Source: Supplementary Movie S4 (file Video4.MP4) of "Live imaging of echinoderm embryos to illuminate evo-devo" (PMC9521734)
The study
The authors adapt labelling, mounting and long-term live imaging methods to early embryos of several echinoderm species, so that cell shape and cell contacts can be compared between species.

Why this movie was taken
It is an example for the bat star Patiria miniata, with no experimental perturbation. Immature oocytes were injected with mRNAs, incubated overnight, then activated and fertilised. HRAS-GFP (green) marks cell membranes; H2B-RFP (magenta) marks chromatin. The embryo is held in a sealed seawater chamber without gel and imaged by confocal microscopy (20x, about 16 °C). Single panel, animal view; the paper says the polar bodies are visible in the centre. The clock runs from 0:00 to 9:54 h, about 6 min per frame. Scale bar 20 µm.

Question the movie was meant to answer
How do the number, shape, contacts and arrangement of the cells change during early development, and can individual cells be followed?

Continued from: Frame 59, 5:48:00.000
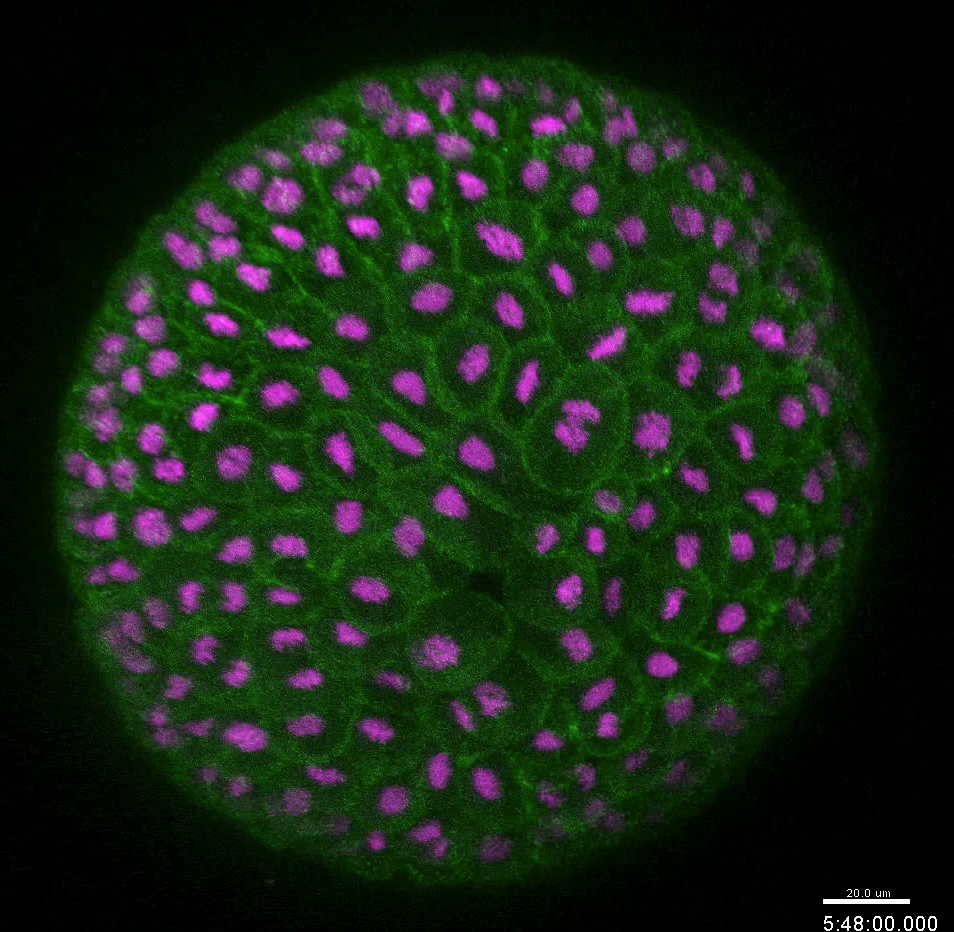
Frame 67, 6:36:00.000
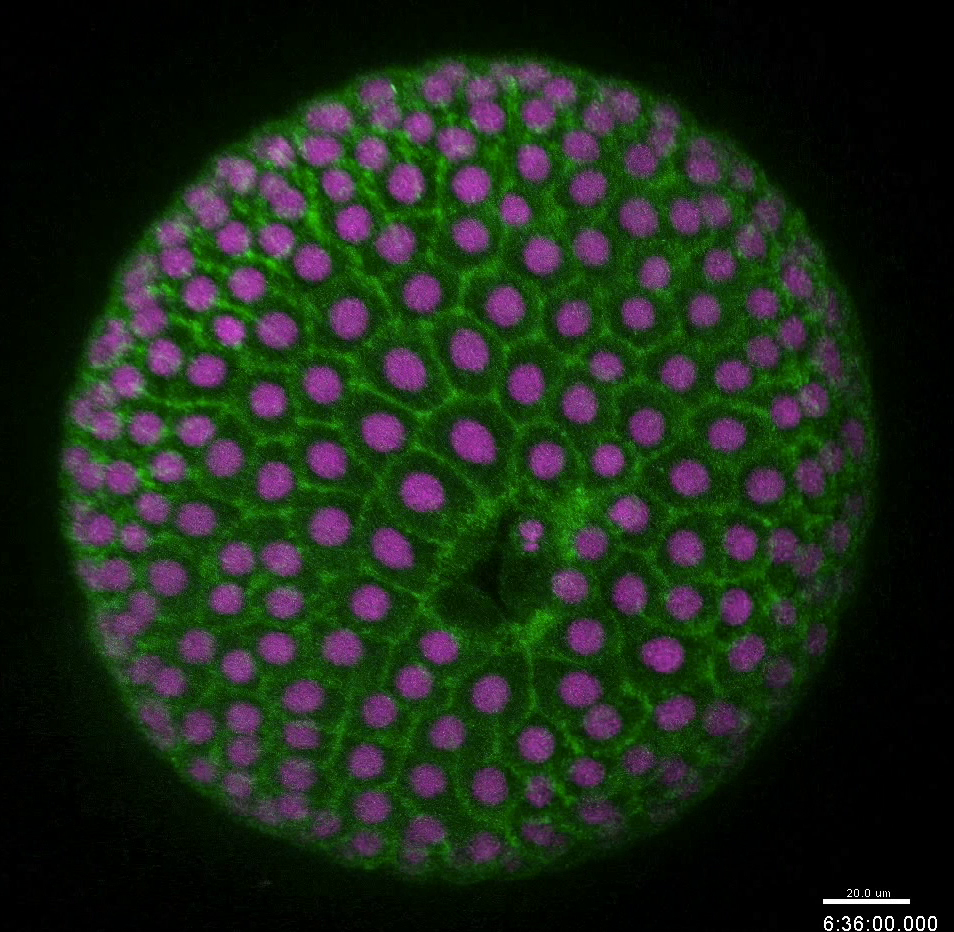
The embryo finishes its ninth cleavage, probably reaching about 512 cells, and enters its longest interphase so far. A few metaphase and anaphase figures remain at 5:54, mostly on the late flank of the polar bodies, but almost all nuclei are decondensed by 6:06. They then round and swell, staying smooth at 6:36, about 60 minutes after the last metaphase peak; at the comparable point in the previous cycle, some cells were already condensing. The maternal clock is therefore still slowing. Gap phases and greater zygotic transcription may be emerging, but these markers cannot show that.

The longer interphase lets neighbours pack into a polygonal sheet with bright HRAS-GFP borders, as expected of a maturing epithelium. Larger cells near the pole keep larger nuclei.

The pole stays almost closed until 6:06, then partly reopens: a gap of about 20 to 30 µm² returns by 6:12 and remains at 6:36, flanked by rounded cell bodies whose nuclei lie away from the gap, with the still-condensed polar bodies beside it. This repeats the interphase widening of earlier cycles, but much smaller, so the near-closure at mitosis was not yet held by firm contacts. HRAS-GFP strengthens around this rim from about 6:24, perhaps through new contacts, constriction, or membranes tilting into view.

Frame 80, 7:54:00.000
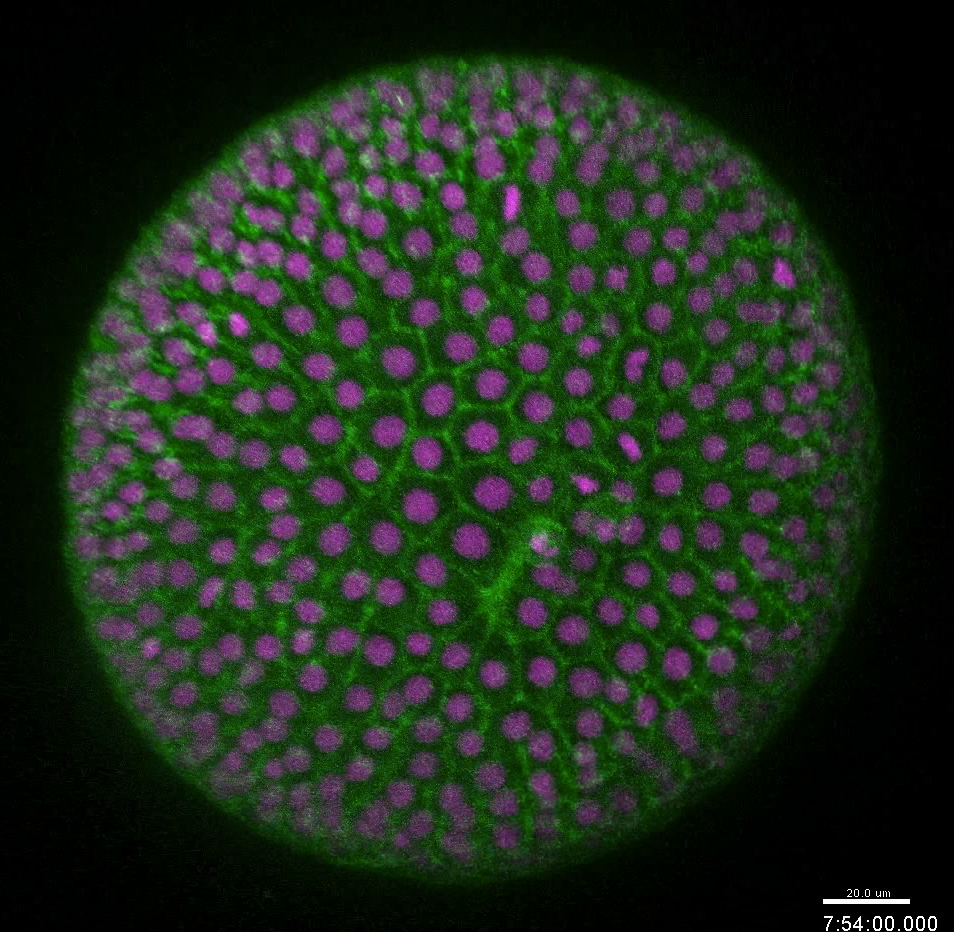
The embryo completes most of its tenth cleavage, probably approaching 1,000 cells, and the opening at the animal pole closes in this view. Large rim cells opposite the polar bodies and a separate patch of smaller cells on one flank of the polar bodies condense first, by 6:42. Mitosis is most widespread around 7:00 to 7:12, about 90 minutes after the last peak against 66 before. Cells on the other flank, already among the last in the ninth round, mostly divide around 7:20 to 7:30, and isolated metaphases remain at 7:54. Large cells leading fits control by the nuclear-to-cytoplasmic ratio, but the repeatedly early small cells and late flank suggest local or lineage timing too.

A dark gap is still visible at 6:54 and gone by 7:00, as the rim cells divide and their smaller daughters pack around it. By 7:42 borders converge there, and by 7:54 HRAS-GFP marks a bright seam about 30 µm long, ending at the polar bodies. In other embryos of this species the animal openings close at about the 512-cell stage (PMC11112164), which fits closure as those cells divide here. Division and packing probably bring the edges together; new adhesion or apical constriction may finish the seal. Deeper closure and barrier function remain untested.

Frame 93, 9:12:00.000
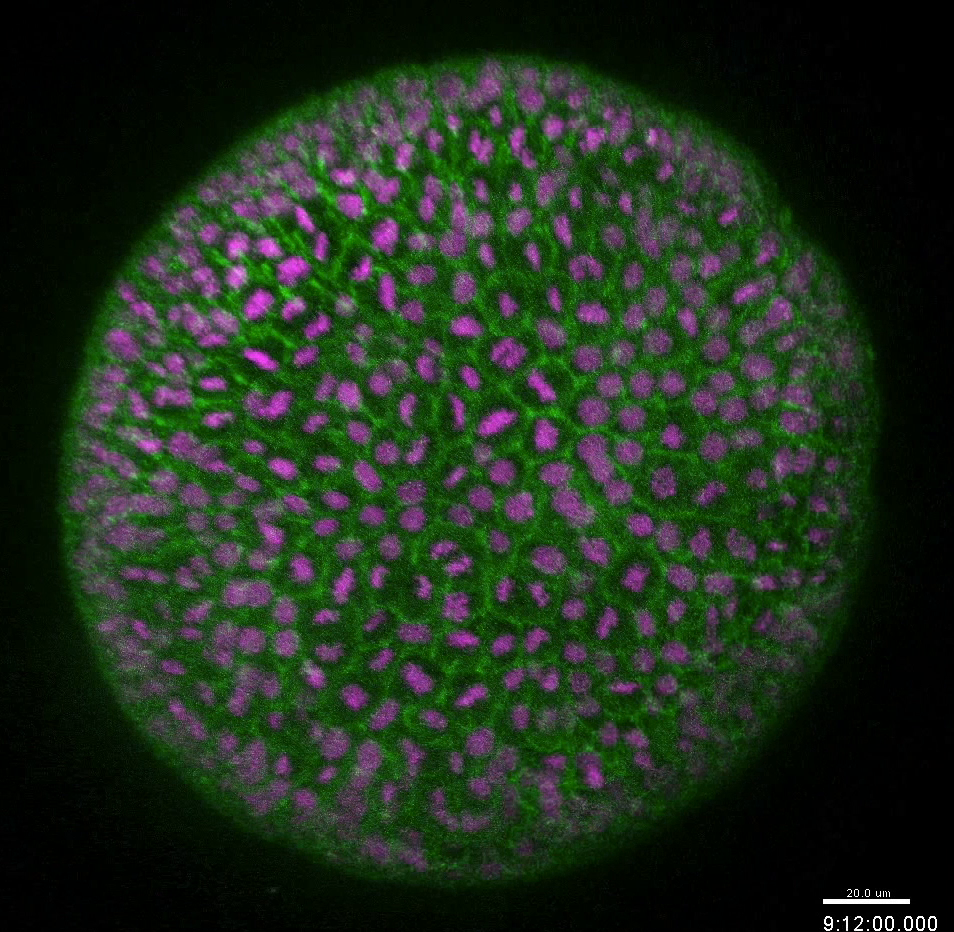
The embryo seals its animal pole, then enters its eleventh cleavage as a spreading wave, heading from about 1,000 toward 2,000 cells. In interphase, the HRAS-GFP-rich seam shortens from over 30 µm to about 20 µm by 8:18 and to a focus with radiating borders by 8:24 to 8:36, suggesting cells converge by junction shrinkage or apical constriction. The focus fades by 8:48, and no gap reopens during the divisions that follow, so contacts now appear to hold through mitosis.

Large cells beside the pole condense first, by 8:24, together with the same early patch. Mitosis then spreads outward, and by 9:12 some early cells have re-formed small nuclei while cells farther out hold metaphase plates. Many cells on the late flank remain in interphase; they also divided late in the last two rounds, so timing is probably partly inherited. Mitosis is widespread about two hours after the last peak, against 90 minutes before, so the cycle keeps lengthening. A shallow notch on the embryo's edge at 9:12 may be local bending of the sheet.

The polar bodies leave the seam: by 8:00 to 8:06 their condensed chromatin, in its own rounded HRAS-GFP outline, lies over a large neighbouring cell, so they are not trapped in the closing junction. They can be followed beside that cell's chromosomes until about 8:42, then no longer confidently.

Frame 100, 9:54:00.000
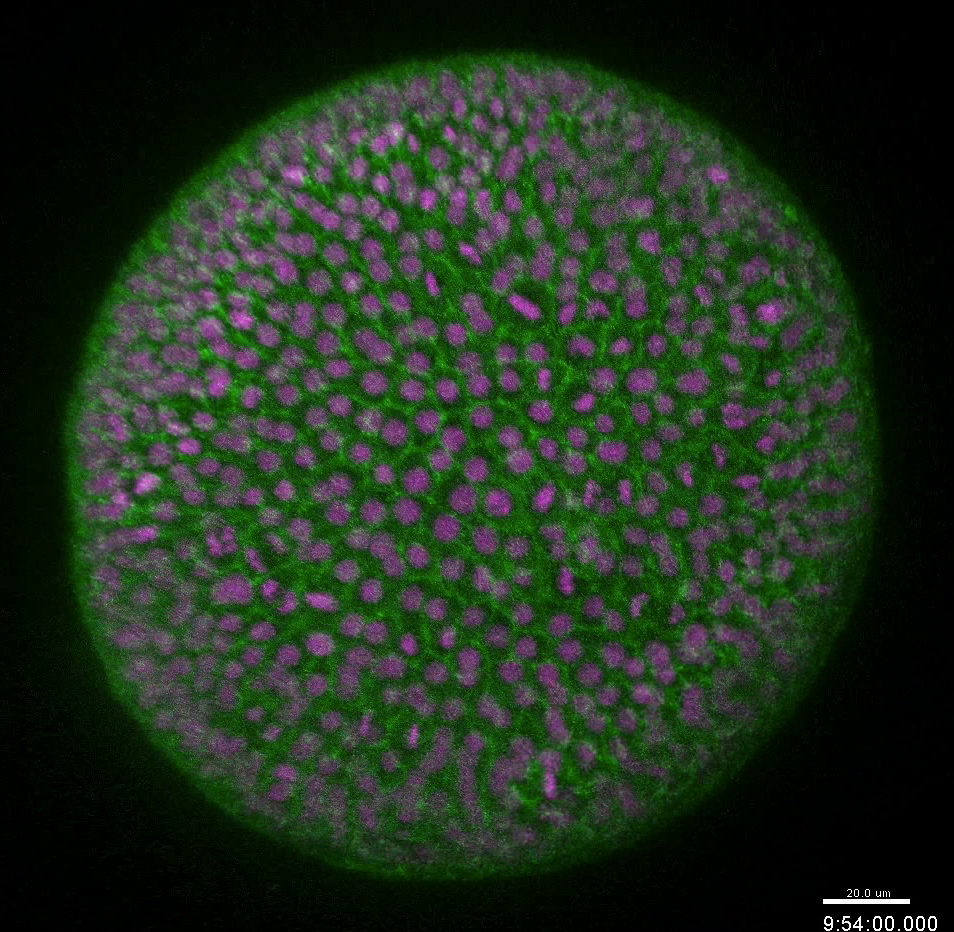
The embryo completes its eleventh cleavage in most visible cells, probably nearing 2,000, as the mitotic wave moves into its late-dividing region. Around and opposite the pole, condensed chromatin re-forms small nuclei, and by 9:36 these cells are largely in interphase. Many cells on the late flank, on the former polar-body side, reach metaphase only between 9:36 and 9:54, and a few are still dividing at the end. This round has now spread over about 90 minutes. The same region lagging again supports inherited or regional timing, though nothing here identifies its cause.

The embryo is still about 190 µm across, so cells keep shrinking: nuclei are now only about 5 µm wide, under half the four-cell value, probably because each cell has less cytoplasm and imported material, and because many have only just re-formed. They lie in a fairly even array about 8 µm apart. Late mitotic cells round up between HRAS-GFP borders without opening gaps, supporting lasting epithelial contacts. The edge notch smooths out by 9:24, so it was transient bending or local cell rounding, not invagination.

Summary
The bat star embryo divides a fixed volume into an epithelial shell about 190 µm across, probably using maternal stores. From 0:00 to 3:36 its cells cleave nearly in step, with metaphases about 42 to 48 minutes apart. Spindle axes switch between early rounds, spreading rounded, weakly attached cells around a hollow open at the animal pole (3:12). From about 4:30 the cycle lengthens, through 54, 66 and 90 minutes to about two hours, and synchrony breaks into regional waves. Fully swollen nuclei stay about 11 to 12 µm wide until about 128 cells while cells halve each round, so the nuclear-to-cytoplasmic ratio rises just before the slowing. A falling supply of maternal factors per nucleus is a likely cause, untested here.

Contacts mature meanwhile. HRAS-GFP-rich borders straighten in interphase and fade in mitosis, and by 6:36 the cells form a polygonal sheet. The opening narrows when rim cells divide and partly re-widens in interphase: about 2,000 µm² at 3:24, 1,000 at 3:54, 1,300 at 4:18, 300 at 4:48, nearly 600 at 5:18, almost nothing at 5:48, and a small gap again from 6:12. It is gone by 7:00, a seam at 7:54 and a focus by 8:24 to 8:36, and no gap reopens during later divisions. In other embryos of this species animal openings also close around the 512-cell stage (PMC11112164). By 9:54 about 2,000 cells probably remain in this sheet, with no sign of gastrulation in this animal view.

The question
The movie answers partly. Arrangement and contacts are clear: two rounded cells with a deep cleft (0:00) become an open ring of loosely touching cells (3:12), a partly packed shell (4:48), a polygonal sheet (6:36) and a closed, finely divided epithelium (9:54). Cells become smaller and less rounded at their borders. Numbers beyond the four-cell stage are inferred from division rounds, because deep and vegetal cells are hidden; the density of nuclei near the pole agrees, suggesting roughly 450 cells at 6:36, 900 at 8:12 and 1,700 at 9:54.

Surface cells can be followed well until about 4:48, and large polar cells for longer. By 9:54, small crowded nuclei, weak borders and six-minute sampling make lineages ambiguous. Cell height, vegetal contacts and barrier function are not shown.

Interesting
1. Mitotic order becomes regional and then stays. One flank of the polar bodies divides early from the eighth to the eleventh cleavage, the other is last from the ninth, and their separation grows from about 10 to 20 to 40 minutes; large polar cells are also early from the ninth. This could mean that small inherited timing differences accumulate as the cycle slows, with cell size adding to them. The order is well supported; the cause is not. Measuring cell volume in 3D lineages, and altering DNA content or cytoplasmic volume, would test it.

2. The opening works like a leaky ratchet: mitosis narrows it and interphase gives part back, until the tenth cleavage. At 5:48 it also shrinks before one advancing rim cell visibly divides, so rounding, spreading or neighbour pressure may add to oriented division. I am confident of the rhythm and moderately sure of the extra force. Blocking division, cutting rim cells with a laser and imaging myosin would separate these forces.

3. Polar-body chromatin stays condensed beside dividing cells, shifts off the seam onto a neighbouring cell by about 8:06 as the pole seals, and can be followed to about 8:42. The polar bodies could be left outside, engulfed or degraded; my confidence in any fate is low. Labelling them and imaging full depth would decide.

